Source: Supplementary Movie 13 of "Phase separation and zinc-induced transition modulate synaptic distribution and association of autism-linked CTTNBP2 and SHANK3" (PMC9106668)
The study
The authors express GFP-tagged CTTNBP2, normal or carrying autism-linked mutations, in cultured cells and neurons. They test how the protein is organised and how mobile it is, and whether mutations or added zinc make a difference.

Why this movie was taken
It is one of a set of fluorescence recovery after photobleaching (FRAP) recordings comparing normal protein, the D570Y mutant, and D570Y with zinc. Here live COS1 cells at 37 °C express GFP-CTTNBP2 D570Y, and 1 mM zinc sulphate was added to the medium 30 min before bleaching. Green is the GFP-tagged mutant protein. Single panel, single confocal plane. The methods give 15 scans, a 5 ms pulse of 488 nm laser on a small spot, then 385 images at 860 ms intervals; the file has 200 frames, so its exact timing is uncertain. No clock, scale bar or mark of the bleached spot is visible in the first and last frames.

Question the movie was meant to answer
With zinc present, what happens to the mutant protein's GFP signal in the bleached area over time?

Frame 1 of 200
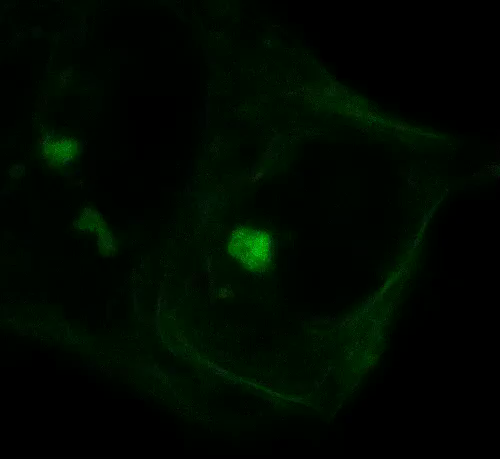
CTTNBP2 is a neuronal scaffold protein that, in other work, binds cortactin and microtubules and helps organise dendritic spines. Its N-terminal coiled coil lets it oligomerise, and the rest of the chain is largely disordered (PMC7654188), which probably favours weak multivalent contacts, so the protein can collect into condensates. COS1 cells have no synapses, so they test this self-assembly outside its usual setting.

Here the GFP-tagged D570Y mutant is split between two pools. It is most concentrated in a few compact bodies beside large signal-poor areas that are probably nuclei, but these hold only about 15% of the signal in this plane. The rest is a much fainter pool that fills the cytoplasm and lines the cell edges. In other work D570Y binds microtubules 2.5 to 4 times more than normal protein (PMC7654188), so this pool may sit on microtubules as well as on cortical actin. The brightest body is blocky and unevenly dense inside, and a dimmer neighbour is bent and lobed. Freely flowing droplets would tend to round up, so these shapes hint at a stiffer, gel-like or aggregated material, though shape alone cannot prove it.

Zinc has been present for half an hour, and could bridge protein chains. Bleaching will test exchange: mobile molecules should refill the spot from the rest of the body or from the cytoplasm, while locked ones should leave it dark. No bleached gap is evident yet, so this is probably the pre-bleach state.

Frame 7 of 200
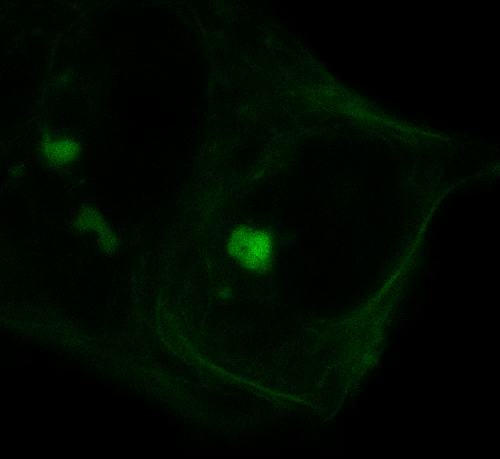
The mutant protein has not visibly redistributed over this interval, probably only several seconds long. The brightest condensate keeps its blocky outline and its denser side facing the probable nucleus. A small, dim pocket in its other half is clearer now, but a faint dip was already there at the start, so it is more likely a pore, an excluded structure or a thinner region than a fresh bleach spot.

Such steady internal unevenness suggests that this material does not mix quickly, though uneven thickness could look the same.

The faint pool now resolves into fine curved strands along the cell edges and through the cytoplasm, probably protein bound to actin bundles or microtubules. They sharpen across the whole field without moving, as expected from improving image compression rather than new binding.

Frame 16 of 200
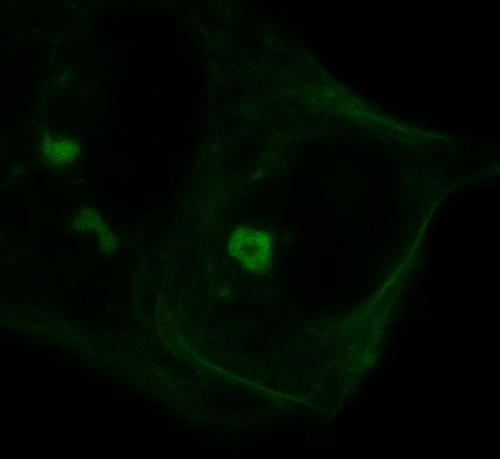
The laser pulse has now destroyed the GFP fluorescence of mutant protein in the middle of the brightest condensate, leaving a dark core inside a bright ring. The body stayed steady through frame 15; at frame 16 the core falls to about 43% of its earlier brightness. The protein itself should still be there, only dark, since the condensate keeps its outline. The neighbouring condensates and cytoplasmic strands hold their brightness, so the loss is local.

This timing matches 15 pre-bleach scans, so the file probably keeps every scan, about 860 ms apart.

The centre of the loss lies on the inner part of the dense side facing the probable nucleus, right beside the earlier dim pocket. The gap we see is therefore two things side by side: dense protein that has just been bleached, and a pocket that was already poor in signal. The outer ring also dims, to about 84%, probably from the spread of the beam, though some bleached molecules could already have mixed outward. A distinct gap in this first post-bleach image means mixing did not erase it before the scan.

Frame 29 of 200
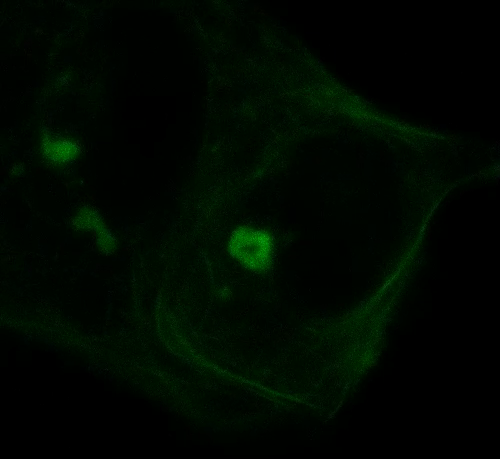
Mutant protein is starting to re-enter the bleached core, but slowly and incompletely. Over the roughly 11 s since the pulse, the core rises from about 43% to 53% of its earlier brightness, about a sixth of what was lost, and most of that comes in the first 4 s or so. Some GFP-D570Y molecules therefore probably let go of their partners and exchange with bleached ones, while many have not yet been replaced. A freely flowing droplet would usually refill a gap this small within seconds, so this fits a viscous or gel-like condensate with zinc present.

The ring does not pay for this gain. It brightens too, from about 84% to 92%, and so does the condensate as a whole. Mixing from ring to core within this plane cannot explain that, so fresh protein probably arrives from the cytoplasm, which holds most of the signal, or from parts of the body above and below. Part of the quick jump could instead be GFP itself, which can return from a temporary dark state after a bleach (PMC4169462). The condensate's angular outline does not round up, so any exchange proceeds without visible flow of the whole body.

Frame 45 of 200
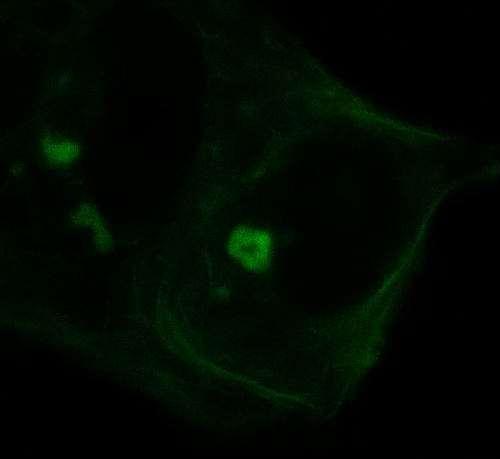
The mutant protein has barely refilled the bleached core over this further 14 s or so. About 25 s after the pulse, the centre is still clearly dimmer than the ring, with nearly the same depth and outline as before: it gains only about one percentage point of its earlier brightness. The slight early recovery has therefore slowed sharply. This fits a small mobile fraction that exchanged first, while most GFP-D570Y molecules stay held by many simultaneous contacts, probably coiled-coil oligomers and bridges between chains. The older dim pocket forms one side of the dip, so its darkness has to be judged against the same place before bleaching. By that test the bleached centre beside the pocket is still at less than half.

The ring neither dims nor closes inward, so the condensate is not mixing or contracting visibly. It keeps its angular shape. The bent neighbour slides a little toward the compact condensate beyond it, by roughly 7% of the bleached body's width, and stays lobed. A body that moves without relaxing strengthens the gel-like reading. Zinc could be stabilising these contacts, but only the zinc-free D570Y recording can test that.

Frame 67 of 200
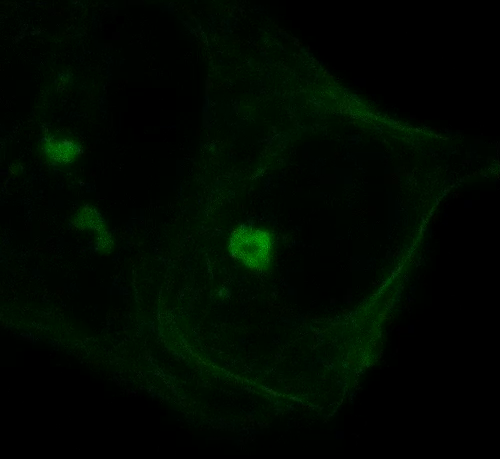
The mutant protein refills the core only a little further. About 44 s after the pulse, the centre remains a distinct oval of low signal inside a bright ring, but averaged over several scans it has gained about two percentage points in 19 s, to roughly 56% of its earlier brightness. The ring does not change over the same interval, so this is not a general brightening. It points to a slow phase behind the quick early one: a few GFP-D570Y molecules are released over tens of seconds, as expected when molecules must break and remake several contacts to reach the centre. Most of the loss still stands.

The side of the ring facing the probable nucleus keeps its brightness, at about 90% of its earlier level, so the lightly bleached rim does not go on recovering while the core lags.

The condensate keeps its angular outline. The bent neighbour slides part of the way back and stays lobed, so neither relaxes like a liquid on this timescale.

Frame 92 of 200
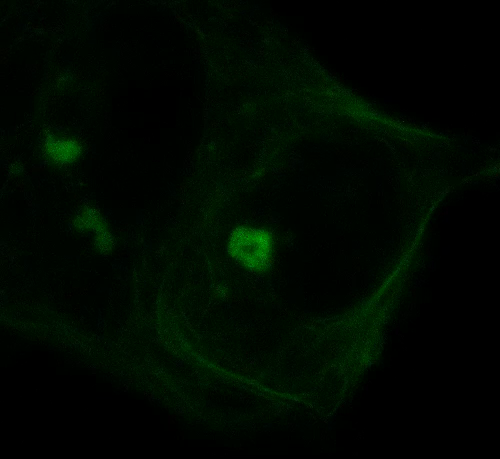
The mutant protein has stopped refilling the core at a rate we can see. About 65 s after the pulse, the centre remains dimmer than the ring, at about 55% of its earlier brightness, no higher than 21 s earlier. The small slow gain of the last interval has levelled off, so most of the bleached GFP-D570Y is probably held in place or released only over minutes. The zone that has lost most is still centred on the bleached spot, in protein that was dense before the pulse. The dim pocket beside it makes the oval look larger but has mostly returned to its own earlier level.

The unbleached condensates in the neighbouring cytoplasm lose only about 5% of their signal, so fading from repeated scanning is unlikely to be hiding a large recovery. They also keep their irregular shapes, and no condensates fuse or round up, consistent with slow relaxation throughout these cells.

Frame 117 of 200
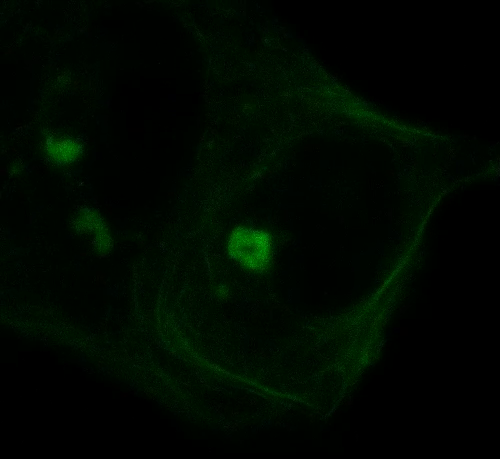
The mutant protein is still not refilling the core to any clear extent. About 87 s after the pulse, the centre remains dimmer than the ring, at about 56% of its earlier brightness, and has changed over these 21 s by no more than the flicker between scans. If GFP-D570Y in the core is being released, it takes longer than this interval to show. Molecules that detach are probably recaptured by nearby partners before they travel far, so replacement of the bleached ones lags.

The condensate keeps its angular form. Its edge away from the probable nucleus looks slightly more indented, but this could be a small shift in focus. It is certainly not rounding up, and the bent neighbour stays lobed and about as bright, so the material continues to behave more like a gel than a freely flowing liquid.

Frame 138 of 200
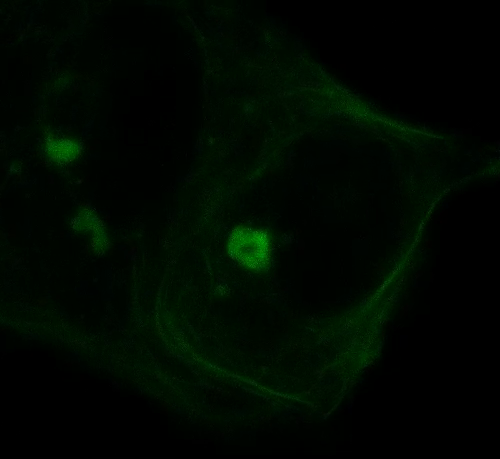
The mutant protein still shows no clear net refilling of the core. About 105 s after the pulse, the centre remains a distinct dim oval within the ring, at about 56% of its earlier brightness, and over these 18 s it varies no more than the flicker between scans. The border of the dip stays recognisable instead of spreading into the ring, so bleached and unbleached GFP-D570Y are not mixing visibly across even this short distance. Most of the core protein is therefore probably held by many contacts at once. The deepest loss has stayed over the bleached spot and has not moved onto the older dim pocket, so the darkness there is real unrecovered protein and not a region that held little to begin with.

The bent neighbour now moves: both lobes slide together away from the bleached condensate by roughly 7% of that body's width. It travels as one piece and keeps its bend, as expected if the cytoskeleton or cytoplasmic flow carries a soft solid. The bleached condensate stays angular, and the indentation I noted is less marked now, so it was probably a focus or noise effect.

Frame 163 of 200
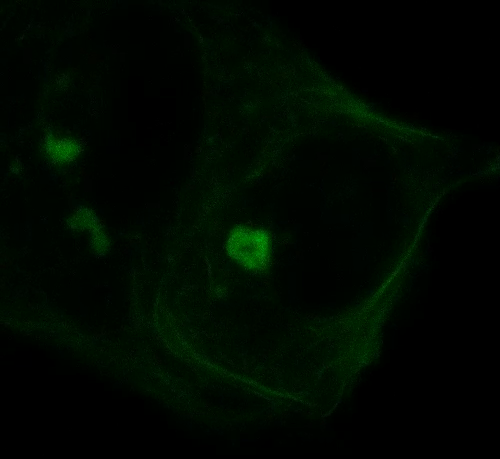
The mutant protein does not fill the core any further at this point. About 126 s after the pulse, the centre is at about 55 to 57% of its earlier brightness, the same as 21 s earlier within the flicker between scans. The core and the condensate's edge look a little softer at times, and the core brightens briefly a few scans before this frame and then falls back. That is too short to be protein arriving, so it is more likely focus or noise. GFP-D570Y in the core therefore stays essentially held.

The bleached condensate stays angular. In the bent neighbour, the upper lobe reaches a little farther outward while the lower one stays put, an offset that appears early in the interval and persists. It continues the slide of the last interval, now mainly in one lobe. Cytoskeletal forces could be nudging this soft solid, or the plane may now cut it differently. Either way, it is not rounding up.

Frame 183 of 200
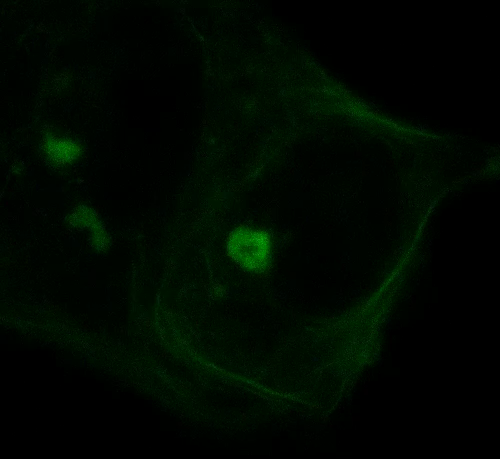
The mutant protein does not fill the core to any visible extent. About 144 s after the pulse, the centre is still a clear dim oval inside the ring, as distinct as 17 s earlier and at about 57% of its earlier brightness. Averaged over many scans, the core has crept up by only about one percentage point per minute since the early gain ended. If that drift is real exchange, each GFP-D570Y molecule is released very slowly, as expected when several contacts hold it and it is recaptured soon after one breaks.

The bleached condensate's outline looks a little smoother, with shallower notches, but it remains angular and the change is small enough to be a focus effect. The bent neighbour slides again, toward the compact condensate beyond it, and keeps its two lobes. Both of its lobes shift together, so it is being carried and not relaxing like a liquid.

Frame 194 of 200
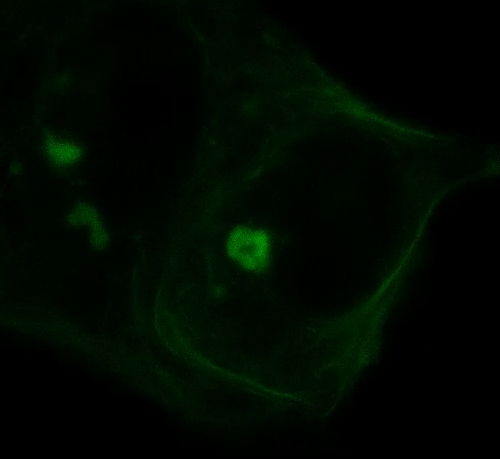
The mutant protein shows no visible net exchange over these last 9 s or so. About 153 s after the pulse, the core is still a dim oval inside the ring, with its depth varying only within the flicker between scans. The notch in the condensate's outer edge is clear again, so the smoothing in my last note was probably focus or noise, not surface relaxation. The bent neighbour finishes its slide toward the compact condensate and keeps its two lobes. The two do not touch or fuse.

Across the recording, the core has regained roughly a quarter of what it lost, most of it in the first seconds. That fits a small mobile pool of GFP-D570Y within a network where most molecules are held by many contacts. The pocket that was dim before bleaching has returned to about 90% of its own level, while the bleached centre beside it, once among the densest parts, is still at about half. The apparent immobile share is therefore not produced by the pocket. The neighbouring condensates have lost less than about 15% of their signal, too little to hide a large recovery. Zinc may help hold this network together, but this movie alone cannot separate its effect from that of the mutation.

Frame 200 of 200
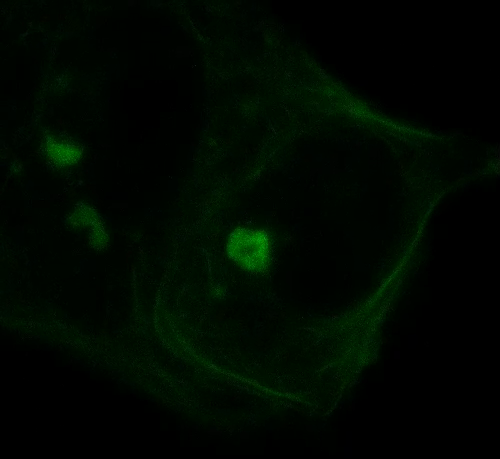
The mutant protein does not measurably refill the core in these last 5 s. About 158 s after the pulse, the dip looks less sharply bordered, but its depth is unchanged within the flicker already seen. The condensate keeps its notch and angular outline, and the bent neighbour keeps both lobes.

The recording ends with recovery incomplete, the core at about 56 to 57% of its earlier brightness. A small GFP-D570Y pool probably exchanged early, while most of the core protein stayed held by many contacts or was released very slowly. If every scan was kept, the file stops at about half of the 400 described, so slow exchange could continue unseen. Whether zinc holds the protein in place needs the zinc-free D570Y recording.

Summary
CTTNBP2 is a synaptic scaffold protein whose coiled coil and disordered stretch probably let it gather into condensates through many weak contacts. In these zinc-treated COS1 cells, the GFP-D570Y mutant is most concentrated in a few angular or lobed bodies near probable nuclei. These hold only about 15% of the signal in the plane; the rest is a fainter pool in the cytoplasm and on strands along cell edges. Times assume every 860 ms scan was kept.

The protein showed no visible rearrangement before the pulse. At frame 16 (about 13 s into the file), the laser cut the core of the brightest condensate to about 43% of its earlier brightness. The core rose to about 53% within 11 s, mostly in the first 4 s, and to about 56% by 44 s. From then to the end, at about 158 s, it crept up by only about one percentage point per minute. The ring and the whole body brightened along with the core at first, so the early gain was not simple mixing from ring to core; it probably came from the cytoplasm or from out of plane, with some return of GFP from a dark state possible (PMC4169462). The condensate neither closed in nor rounded up, and its neighbours faded only modestly. Most of the core protein is therefore probably held by several contacts at once, as in a gel.

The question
With zinc present, the GFP-D570Y signal in the bleached core recovers a little early, then almost levels off, and recovery is incomplete when the file ends: roughly a quarter of the loss is regained. Frame 16 shows the fresh gap, frame 29 the early gain, frame 67 the end of the slower gain, and frames 92 to 200 the persistent dim centre. A pocket that was dim before bleaching lies beside the bleached spot and enlarges the dark oval, but it does not cause the result: the pocket returns to about 90% of its own level, while the bleached centre stays at about half.

For comparison, the paper's zinc-free D570Y recording, measured in a similar spot with motion followed, regains about 55% of its loss by the same time, against about 22% here. That agrees with zinc slowing exchange of the mutant. It is one condensate each, and the zinc-free one is smaller in the image, so it is a hint and not a test.

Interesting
First, the largest bodies lie beside probable nuclei. They could be aggresome-like deposits of misfolded mutant protein instead of functional condensates. This is a guess, since no nuclear or organelle marker is present. Staining for ubiquitin, vimentin and γ-tubulin, and depolymerising microtubules, would test it.

Second, the bleached condensate was uneven before bleaching, with a dense side toward the probable nucleus and a dim pocket. The unevenness is clear and steady, but not its cause: it could be an enclosed organelle, a pore or a thinner region. Z-stacks, electron microscopy and a second label would separate these.

Third, the bodies move independently while keeping their shapes. The bent neighbour wanders throughout, first toward the compact condensate and partly back, then away from the bleached body (mostly frames 117 to 155) and again toward the compact one (frames 163 to 191). A small spot beside the bleached condensate also drifts, and the compact one at times moves the opposite way. Nearby strands and the bleached body shift much less. Tethering or pulling by the cytoskeleton is plausible, because D570Y binds microtubules more strongly than normal protein in other work (PMC7654188), but flow and focus could contribute. Tracking them in three dimensions with labelled actin and microtubules, with and without latrunculin or nocodazole, would test it. The bleached body's own slide also matters for the result: a fixed measuring spot would show the core at about 62% at the end instead of about 57%.

